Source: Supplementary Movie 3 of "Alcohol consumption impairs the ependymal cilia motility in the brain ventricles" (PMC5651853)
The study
The authors film motile cilia on the ependymal cells lining the brain ventricles, in fresh mouse and rat brain sections, measure beating frequency and beating angle, and test whether ethanol, added to slices or given by oral gavage, affects them.

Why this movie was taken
It is part of the basic description of cilia in the mouse lateral ventricle, without ethanol. A thin sagittal section of wild-type C57BL/6 brain was kept in medium at 37 °C and imaged live by differential interference contrast (DIC, 60x oil objective). There is no fluorescent marker; grey levels are optical contrast only. Single panel. The printed label 'Type III' is the authors' name for one category of ependymal cilia. Stated capture rate 200 frames per second, so the 200 frames should span about 1 s. The printed counter runs from 00:00 to 03:19 without units; read as minutes and seconds it does not fit that rate, and it appears to advance by one count per frame. No scale is given.

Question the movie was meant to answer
How do the cilia of these ependymal cells move, at what beating frequency and through what angle?

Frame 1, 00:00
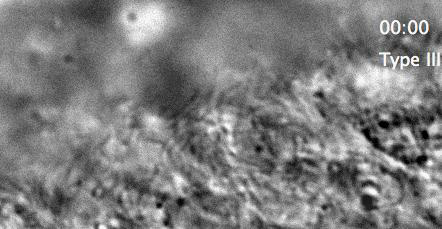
Ependymal cells form a single-layered epithelium between the brain tissue and the cerebrospinal fluid of the lateral ventricle, and they carry motile cilia on the face toward the fluid. From other work, each such cilium is built on a 9+2 microtubule axoneme. Dynein arms burn ATP to slide neighbouring doublets, and the axoneme's links convert that sliding into bending. Repeated asymmetric strokes, aligned by the orientation of the basal bodies, push fluid along the wall.

Here the slice is untreated and kept at 37 °C, which matters because dynein turnover and beat rate depend on temperature. The recording asks how often these "Type III" cilia beat and through what angle; at 200 frames per second, even a beat of tens of hertz would be sampled several times per cycle.

In this first frame the ventricular border runs obliquely, with granular, textured tissue below and smoother, fluid-filled lumen above. Fine, roughly parallel streaks fringe the border and are probably cilia, seen through refractive contrast alone, although overlapping tissue makes single shafts hard to trace. The pale round body in the lumen is out of focus and may be a loose cell or debris. One still cannot show beating, so stroke direction, frequency and angle remain open.

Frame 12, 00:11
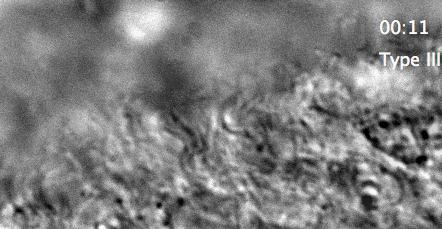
The ependymal cilia are actively beating: their shafts swing and bend while the cells carrying them stay put. In the central part of the fringe, roughly parallel streaks give way to a dark, S-curved bundle by 00:04, then to arcs folded over by 00:09, and a curved bundle is back at 00:11. The dark granules in the tissue below and beside them hold position, so this is not slice drift. Some of the texture I took for tissue at 00:00 is therefore ciliary.

Such bends probably reflect dynein activity switching between sides of the axoneme, and neighbouring shafts curving together suggests locally coordinated beating. At the stated 200 frames per second the interval is about 55 ms. The two curved bundles resemble each other only loosely: the one at 00:11 is a longer, shallower S, so it may not be at the same phase. Their 7-count gap therefore gives only a rough cycle of 35–40 ms, or 25–30 Hz. Power and recovery strokes, and the beating angle, cannot yet be separated because overlapping cilia hide single shafts.

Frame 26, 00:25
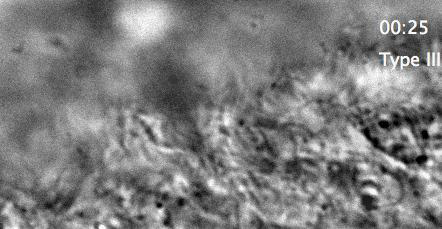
The ependymal cilia keep cycling between folded and extended shapes, repeating the sequence closely enough to show a rhythmic beat. In the central tuft, the S-curved shafts at 00:11 fold into nested arcs by 00:13, open into straighter, slanting shafts by 00:18, curve again at 00:20, stay folded in arcs from 00:21 to 00:23 and lie extended at 00:25. The curved bundle of 00:04 returns at 00:12 and again at 00:20. Two successive 8-count intervals give about 25 Hz at the stated capture rate.

Unfolding from 00:23 to 00:25 takes only about 10 ms. Speed alone does not say whether this is the power stroke or the last, straightening part of recovery, as dynein-driven bends leave the tip. Overlap leaves that open and the angle unmeasured. A neighbouring tuft lower on the wall also folds at 00:23, but one coincidence does not show phase coupling. A small body in the lumen moves along the wall from 00:23 to 00:25, toward the granule-packed cell farther along it, consistent with fluid being moved that way.

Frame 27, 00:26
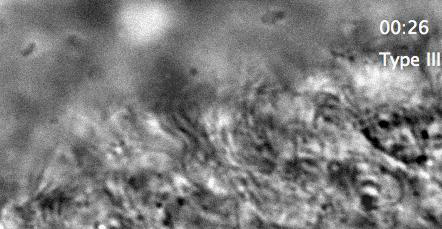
The extended central tuft now swings along the wall toward the granule-rich cell within a single count, about 5 ms. The kinked shafts that leaned away from that cell at 00:25 give way to a straighter, nearly parallel bundle displaced toward it, while the tissue granules beneath stay fixed. A rapid move with little bend would fit a power stroke, in which dyneins probably slide doublets along much of the axoneme at once. If so, the 00:25 posture was closer to the start of that stroke than its end. Overlap means I cannot be sure these are the same shafts.

Several small bodies in the lumen also shift the same way, if I match them correctly, so the stroke may be dragging fluid along. One step cannot separate net flow from back-and-forth motion.

A tuft beside the granule-rich cell is folded into arcs while the central one is extended, so phase coupling is at most local, perhaps with a lag along the wall.

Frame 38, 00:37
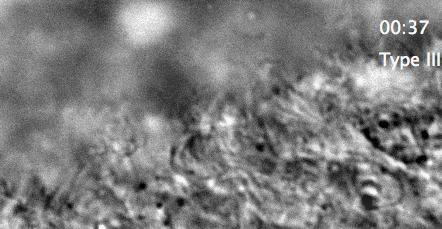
The central tuft's cilia complete another full beat and start the next, at a steady rate. The slanting bundle of 00:26 is back at 00:33, and folded arcs like those of 00:23 recur at 00:30 and 00:37. Over the record so far the tuft repeats best after 8 counts and next best after 7, so about 26 Hz at the stated rate.

The shafts tip toward the granule-rich cell by 00:28, fold, then re-extend away from it by 00:32–00:33. This order suggests that the rapid unfolding is the recovery stroke's end and that the swing toward the cell is the effective stroke. The lean changes by roughly 100° in projection, but overlap means these may not be the same shafts.

An elongated body in the lumen keeps moving toward the granule-rich cell's side from 00:26 to 00:30, over half a cycle, which favours net flow. At 00:37 the tuft beside that cell is extended while the central one is folded, reversing 00:26. That need not be a fixed phase lag: a tuft lower on the wall repeats about every 4 counts, near 46 Hz, so neighbouring tufts can run at different rates.

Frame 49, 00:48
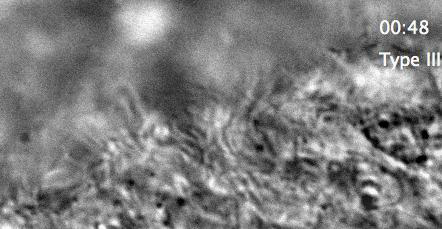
The central tuft's cilia run through one and a half more beats, showing that each reversal probably starts near the base and travels toward the tip. Shafts leaning away from the granule-rich cell at 00:41 are kinked at 00:42, their lower parts already swung toward it while the tips trail. By 00:44 the tips lean toward that cell but the lower parts have turned back; they then lie low along the wall at 00:46 and re-extend away by 00:48. Such a bend would fit dynein switching that spreads outward from the base, and makes the effective stroke less rigid than I suggested at 00:26.

The low-lying shafts of 00:39 recur at 00:46 and the extended ones of 00:41 at 00:48. Counting extended postures from 00:18 gives four cycles in 30 counts, about 27 Hz. Between 00:39 and 00:43 the most distinct shafts turn from almost flat along the wall, pointing away from the granule-rich cell, to leaning toward it, about 110° in projection. Overlap leaves it uncertain that these are the same shafts, so this is only a rough minimum for the swing.

One dark granule at the base shifts back and forth while its neighbours stay fixed, so it is probably among the cilia, not in fixed tissue.

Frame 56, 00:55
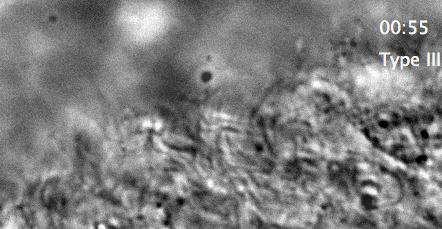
The cilia are keeping fluid moving along the wall: several bodies in the lumen travel toward the granule-rich cell's side on consecutive counts, although the shafts below reverse. One small body far above the fringe advances steadily from 00:52 to 00:55, as does another above the central tufts. That strengthens the case for net flow. A larger dark body near the tips appears to jump several times farther between 00:54 and 00:55, if I match it correctly, which would fit pulses of fluid thrown close to the cilia.

Neighbouring tufts do not share one rhythm. On the side away from the granule-rich cell, a tuft repeats about every 5 counts, near 39 Hz at the stated rate; the central tuft still repeats after 7–8 counts, near 26 Hz. At 00:55 the central shafts lie low and dark, so they have not yet returned to the extended posture of 00:48, as expected if their cycle is slightly longer than 7 counts. Dyneins in adjacent cells therefore probably cycle independently, and shafts from the two tufts overlap in view. The beating angle stays unresolved.

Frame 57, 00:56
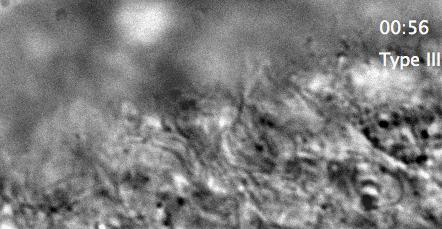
The central tuft's cilia re-extend within a single count, about 5 ms. The low, dark bundle and sharply kinked shafts of 00:55 give way to nested, nearly parallel shafts that rise from the wall and bend away from the granule-rich cell, while the tissue granules stay fixed. This fits the rapid re-opening seen at 00:46–00:48, probably the late recovery stroke as bends travel outward along the axonemes. Shafts just upslope also change, from curves to a narrow bundle standing further into the lumen, so neighbouring groups differ in posture.

The posture resembles the extended one of 00:48, 8 counts earlier, which fits the central rhythm of about 26 Hz. The arcs seen at 00:50 belong partly to the faster neighbouring tuft and are not a safe reference for this one.

The larger dark body near the tips is no longer where it was; a dark smudge lies lower and farther from the granule-rich cell. If it is the same body, it has been carried back, so fluid near the tips may swirl or oscillate. A small body far above the fringe, if matched correctly, still edges toward the granule-rich cell's side.

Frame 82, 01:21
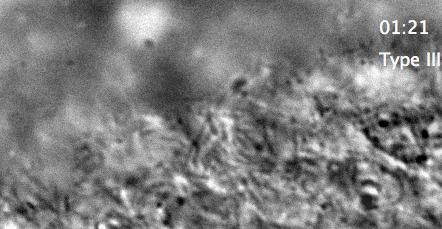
The ependymal cilia beat on without pausing, each tuft at its own rate. In the central tuft, shafts fold into tight curves by 01:00, slant away from the granule-rich cell at 01:04, coil low at 01:08, rise as arcs at 01:13, fold once more at 01:17, and are sharply bent over bright arcs at 01:21. Folded states recur every 8–9 counts, in line with the roughly 26 Hz at which this tuft has beaten since the start.

A tuft lower on the wall fans upright at 01:04 and 01:13, but it completes two beats in that time, since its postures return about every 4 counts, near 46 Hz. The tuft between them repeats every 5 counts, near 39 Hz. Dynein-driven cycles therefore differ almost twofold between cells a short distance apart, in the same medium and at the same temperature.

Fixed granules show the cells remain anchored. Near the tips, dark bodies appear in almost the same place at 01:00 and 01:04, the second slightly farther from the granule-rich cell. If they are one body, fluid there is partly swirling, not only passing by. The beating angle remains unmeasured.

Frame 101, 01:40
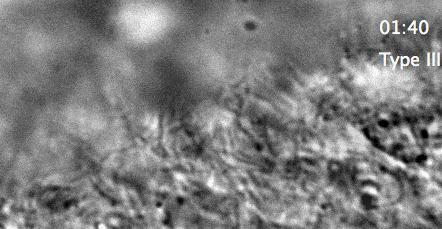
The ependymal cilia keep beating and keep fluid moving along the wall. A dark body above the tufts travels toward the granule-rich cell's side, roughly parallel to the sloping border, on every count from 01:34 to 01:40. That is about 30 ms, most of a central-tuft beat, with uneven steps but no reversal, so the swirling I suggested at 01:04 may apply mainly close to the tips. There, another body moves in jumps, staying almost still from 01:18 to 01:19 and from 01:20 to 01:22, then lurching forward by 01:24 before it seems to stall by 01:27.

In the central tufts, shafts crossing in a V at 01:21 arc over by 01:24, straighten by 01:27, hook sharply by 01:30 and cross again at 01:37. Two cycles in 16 counts give 25 Hz. The lower tuft is faster: it lies folded at 01:27, 01:31 and 01:35 and again at 01:40, three beats in 13 counts, or about 46 Hz. Neighbouring cells' axonemes are therefore not locked to one another. At 01:40 some central shafts stand nearly upright beside bent ones, so phase probably varies even locally.

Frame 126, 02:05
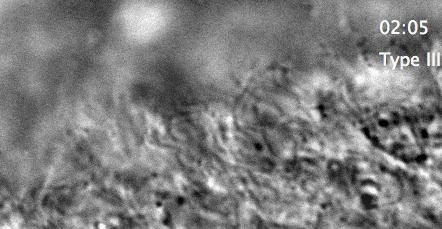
The ependymal cilia go on carrying fluid toward the granule-rich cell's side, now with a fuller track. A body entering above the lower tuft by 01:57 advances along the wall on every count, through 02:01 and, blurring as it passes above the central tufts, to 02:05. That is about 40 ms, roughly one central-tuft beat and about two of the lower tuft's, with no backward step, so it supports net transport.

In the tufts below, a straight shaft leans toward that cell at 01:44, shafts curl into loops at 01:48 and 01:52, a parallel array slants away at 01:57, and crossed shafts give way to hooks by 02:05. The loops suggest bends reaching the distal axoneme. They could also mean the stroke leaves the focal plane, and the lean of about 80° between 01:44 and 01:57 compares possibly different shafts in projection, so it is not the beating angle.

The rates set earlier still hold: about 25–26 Hz in the central tuft, near 39 Hz in the next tuft away from the granule-rich cell and near 46 Hz in the lower one.

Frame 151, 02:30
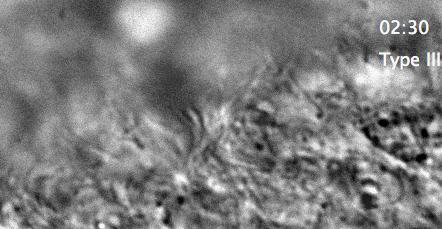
The central tuft's cilia alternate between two opposite bends, giving the clearest rhythm so far. At 02:18 and 02:26 nested shafts bow away from the granule-rich cell with their tips hooked toward it; at 02:22 and 02:30 a dark bundle bows toward that cell while its tips still lean away. The counts between show one beat: arcs at 02:18, shafts extended away at 02:20, the opposite bow at 02:22, shafts leaning toward the cell at 02:24 and arcs again at 02:26. Each posture returns after 8 counts, about 25 Hz at the stated rate, and an S-shaped bundle at 02:14 fits the one at 02:22.

The opposed curvatures fit the base-leading reversal inferred at 00:48: dyneins on opposite sides of the axoneme probably dominate in turn, with the tips lagging. From 02:20 to 02:24 the clearest shafts swing through roughly 100° in projection, but curved, overlapping shafts still prevent a true beating angle.

A ring-like body in the lumen advances toward the granule-rich cell's side on each count between 02:09 and 02:13, again consistent with transport.

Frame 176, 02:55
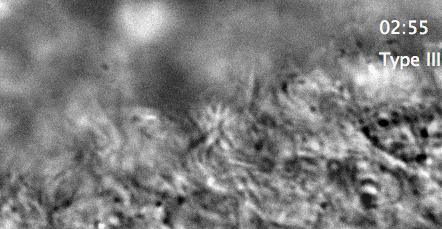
The central tuft's cilia hold their rhythm, and three postures recur on the same interval. Shafts bowed toward the granule-rich cell at 02:30 have a near match in the dark S-shaped bundle at 02:47. Sharply kinked shafts at 02:34 return at 02:42 and again by 02:51, and the crossing, more upright ones of 02:38 return by 02:55. Shafts extended away from that cell appear at 02:36, 02:44 and 02:52, 8 counts apart, so each 17-count interval holds two beats. That gives about 24–25 Hz at the stated rate.

At 02:42 the lower shafts lie along the wall away from that cell, then turn sharply up into the lumen. This probably marks a bend travelling outward late in recovery, as dyneins on opposing doublets take over; it is not the beating angle. Shafts fanning apart at 02:55 suggest imperfect synchrony or overlapping layers.

A small lumen body moves toward the granule-rich cell's side on every count between 02:47 and 02:51, again fitting transport.

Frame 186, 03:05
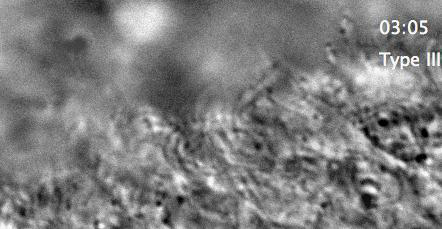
The central tuft's cilia complete a full beat and start another, again at about 25 Hz at the stated rate. The crossed shafts beside a dark bundle at 02:55 have a near match at 03:03, and the nested arcs of 02:57 recur at 03:05, both after 8 counts. In between, the shafts slant away from the granule-rich cell at 03:00 and stand more upright at 03:02. Straight shafts just upslope lean toward that cell at 02:58 and again at 03:05. That pair does not set their rate, because the fringe there changes faster, repeating weakly after 3 and 4–5 counts, so a beat or more probably passes between the two views.

Two bodies enter the lumen by 03:00. The upper one advances toward the granule-rich cell's side through 03:02, 03:03 and 03:05 without reversing, supporting net transport well above the tips. Its change from ring to dark blob probably reflects tumbling or a focal shift. With overlapping shafts and no scale, beating angle and flow speed remain unmeasured.

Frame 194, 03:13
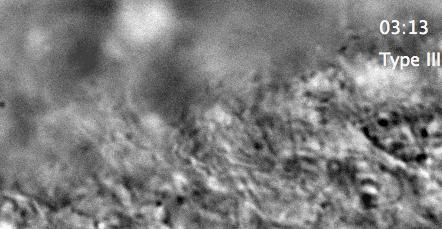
The central tuft's cilia complete about one more beat at the same pace. The nested arcs of 03:05 tighten by 03:06 and open into slanting shafts leaning away from the granule-rich cell by 03:08–03:09; the shafts swing back through 03:11 and are folding low along the wall again at 03:13, 8 counts after 03:05. That keeps this tuft near 25 Hz at the stated rate.

Straight shafts upslope of it lean toward that cell again at 03:12, as they did at 02:58 and 03:05. They do not share the central tuft's interval, and because shafts there move faster than the central ones, these three views probably skip beats. Dynein cycles thus differ from tuft to tuft along the wall.

In the lumen, the body I followed at 03:05 draws ahead of a broad, defocused dark patch and keeps advancing toward the granule-rich cell's side on every count to 03:13. The patch moves the same way at only about a quarter of that speed. Fluid therefore probably moves at different speeds at different depths, although the patch could instead be held back by its size. The beating angle remains unmeasured.

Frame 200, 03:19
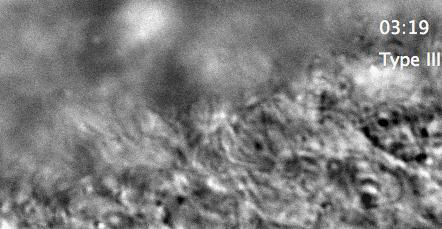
The central tuft's cilia refold, re-extend and reverse again, repeating the base-led turn inferred at 00:42. Shafts curl into a tight loop by 03:14–03:15 and slant away from the granule-rich cell at 03:17. One count later, about 5 ms, they form sharp hooks: the lower parts lean toward that cell while the tips still trail. Dynein activity has probably switched sides near the base first, before the bend reaches the tip.

Tight curls (03:06, then 03:14–03:15) and slanting shafts (03:08–03:09, then 03:17) both return after 8–9 counts, about 22–25 Hz at the stated rate. Averaged over the whole movie this tuft repeats every 7.8 counts, about 26 Hz, with little change from start to end. That value holds for this tuft only: the neighbouring tuft on the side away from the granule-rich cell stays near 38 Hz and the lower one near 46 Hz.

A small lumen body advances toward the granule-rich cell's side from 03:13 to 03:16 without reversing, again supporting net transport. Overlapping shafts leave the true beating angle unmeasured.

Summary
Ependymal cells line the lateral ventricle and push cerebrospinal fluid with motile cilia. From other work, dyneins slide axonemal microtubule doublets, and the axoneme's links turn that sliding into bending. Here the cilia beat without a visible pause from 00:00 to 03:19 (about 1 s at the stated rate), while fixed granules show that their cells stay anchored.

In the central tuft the shafts extend away from the granule-rich cell, swing toward it, then fold low along the wall and re-extend. At 00:42 and 03:17–03:18 the lower parts have reversed while the tips trail, so bends probably start near the base. Opposite curvatures alternate at 02:18–02:30, fitting alternating dynein activity. This tuft keeps one rhythm all through, but its neighbours beat faster, so tufts slip in and out of phase (00:26, 00:37).

Lumen bodies well above the tips moved toward the granule-rich cell's side whenever they could be followed (00:26–00:30, 01:34–01:40, 01:57–02:05, 03:05–03:13), so the strokes, whose fast swing points the same way, probably drive net flow.

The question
Partly. The cilia make rapid, repeated, bending strokes, not rigid swings. If 200 frames per second is correct and the counter advances once per frame, the sharply focused central tuft beats at about 25–26 Hz: its postures return every 7.8 counts from start to end, for example 00:04, 00:12 and 00:20, or 02:22 and 02:30. The next tuft away from the granule-rich cell repeats every 5.2 counts (about 38 Hz) and the lower one every 4.3 (about 46 Hz). Upslope, weaker signals near 43 and 62 Hz are less certain, since 62 Hz leaves only three samples per beat. For comparison, rat ependymal cilia averaged 36 Hz at 37 °C (PMC3555703). The authors' caption sets Type III at no more than 30 Hz and at least 135°; the central tuft fits that rate, but the field also holds faster cilia.

The angle is not settled. The clearest central shafts turn through about 110° in projection (00:39–00:43), but I could not follow one shaft through a stroke, and curling tips go further. The movie neither confirms nor excludes 135°.

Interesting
Neighbouring tufts differ almost twofold in rate within one field, so their changing phase (00:26, 00:37) is better explained by independent rhythms than by a metachronal lag. I am fairly confident of the different rates, less so of their cause: cell type, cilium length or slice damage could each set them. Following the same cells at a higher frame rate, then staining their cilia, would help.

Fluid transport may vary with place. Bodies well above the tips advanced at similar speeds, whereas those near them jumped, stalled or seemed to return (00:55–01:04, 01:18–01:27), and a defocused patch moved at about a quarter of the speed (03:05–03:13). Oscillating flow around the tips beneath steadier flow could explain this. I am moderately sure of net transport but unsure of layering; tracking beads at known heights, with and without a dynein inhibitor, would test both.

The granule-rich cell keeps its granules fixed, yet the brightness at its edge facing the tufts flickers at about 37 Hz. Cilia out of focus above or beside it probably cast this flicker. What the cell is remains a guess: a lipid-laden ependymal cell, an attached immune cell or a damaged cell. Lipid dye, ependymal and macrophage markers, a cilia stain and a viability dye would tell.

